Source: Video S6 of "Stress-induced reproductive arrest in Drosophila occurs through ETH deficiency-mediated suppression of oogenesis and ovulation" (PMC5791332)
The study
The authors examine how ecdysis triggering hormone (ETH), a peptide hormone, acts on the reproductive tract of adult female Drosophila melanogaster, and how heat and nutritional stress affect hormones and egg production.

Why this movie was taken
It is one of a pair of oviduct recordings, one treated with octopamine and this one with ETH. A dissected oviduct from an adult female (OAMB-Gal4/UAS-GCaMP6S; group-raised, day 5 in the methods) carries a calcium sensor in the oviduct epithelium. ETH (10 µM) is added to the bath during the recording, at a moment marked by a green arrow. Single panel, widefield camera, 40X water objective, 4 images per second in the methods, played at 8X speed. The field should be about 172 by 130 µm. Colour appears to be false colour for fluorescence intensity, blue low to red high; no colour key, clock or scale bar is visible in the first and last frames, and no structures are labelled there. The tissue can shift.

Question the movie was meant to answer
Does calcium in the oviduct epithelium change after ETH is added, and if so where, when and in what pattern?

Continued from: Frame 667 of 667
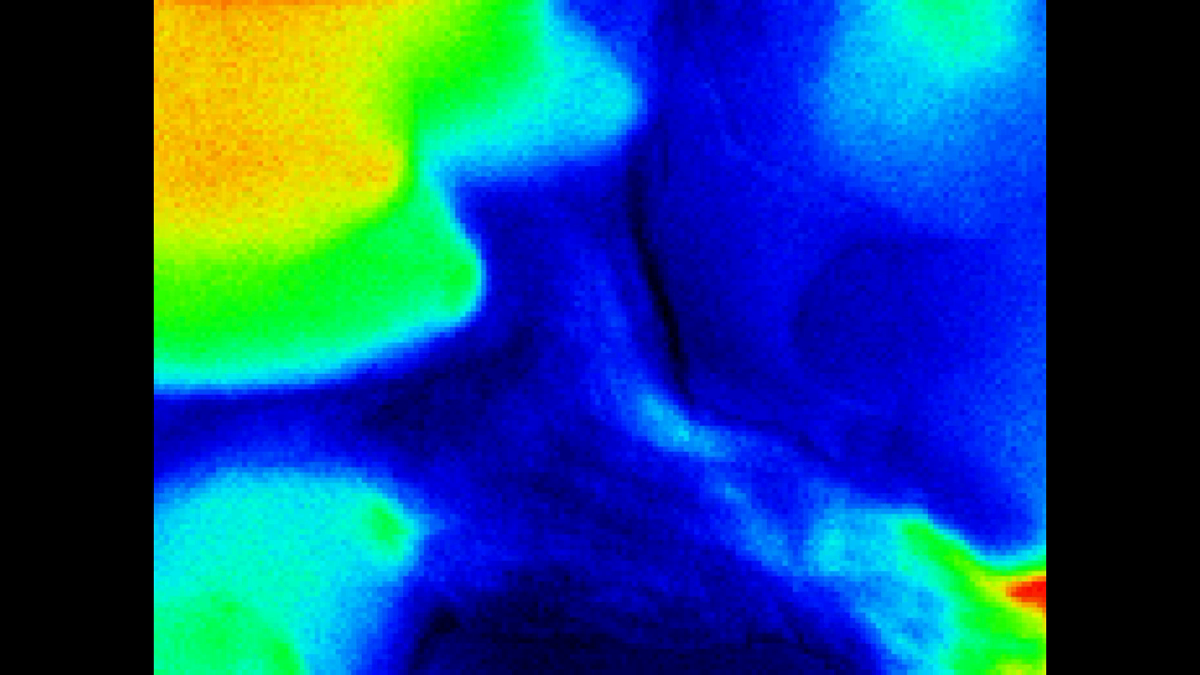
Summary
The oviduct epithelium carries OAMB, an octopamine receptor that in other work supports ovulation through calcium signalling (PMC2650798); here GCaMP6S reports that calcium. Times assume one camera image per movie frame (0.25 s).

Before ETH (0 to about 48 s), small groups of cells fired scattered, repeated transients around the junction. The ETH label faded in from about 48 s and was clear by 57 s. A brief brightening at 58-60 s lit the whole field, including the masses and the space outside the tissue, and then reversed completely, so it was a lighting or exposure change and not calcium. Local firing continued (60-75 s), and larger groups joined by 79 s. A coordinated rise spread around the cleft's inner end by 88 s, and the central junction peaked at about 94 s as the near duct filled. Tissue between the masses recovered by about 115-121 s, while the brightest cleft cells held their plateau until about 136 s and the near duct peaked at 133-136 s. Both then fell together; the cleft site was mostly recovered by 154 s and the duct by 165 s. Store release followed by pumping probably underlies this.

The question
Largely answered for this preparation. Epithelial calcium does rise after ETH. Growth begins around frame 317, clearly exceeds baseline by 345-351, and peaks at different times: the centre near 375, the duct near 531-545. The rise is strongest and longest at the cleft's inner end, then in the near duct; tissue between the masses responds moderately and recovers first. The pattern is patchy recruitment and merging, then a plateau and uneven recovery, rather than one uniform wave or a sustained oscillation. Growth starts about 20 s after the label reaches full strength and is unmistakable by about 30 s, though the true delivery time is unknown. In the paired octopamine recording, a quiet duct instead rises as a whole within about 3 s and stays high. ETH's slower, patchier action would suit an indirect route, and ETH signalling in octopaminergic neurons of the tract is reported to matter for egg production (PMC10455322), but diffusion or preparation differences could also explain it. One preparation without a vehicle control cannot prove that ETH caused the rise, or separate direct action from octopamine.

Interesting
1. Cell groups at the junction fire spontaneously, and activity repeatedly shifts toward the same free margin (frames 91-119, 191-227, 251-295). The octopamine preparation was quiet at baseline, so this is not universal. It could reflect gap-junction coupling, residual nerve input or dissection stress. The firing is fairly certain; the route less so. Test with innexin knockdown, tetrodotoxin and single-cell imaging.

2. The cleft site holds high calcium while tissue between the masses recovers (frames 435-531). Regional differences in receptor level or calcium entry could specialize parts of the tract. The split is well supported; its cause is a guess. Test by mapping ETH receptor and OAMB, removing external calcium, and knocking down ETH receptor in the epithelium.

3. The cleft site and the near duct, recruited at different times, begin to decline together at about frame 545 with no washout shown. A shared drive may be fading, such as ETH breakdown or dilution, or exhausted octopamine release, rather than each region running its own clock. Confidence is moderate, since slight bleaching and drift contribute. Test with continuous perfusion, a second ETH pulse, and a calcium ionophore to check the sensor.

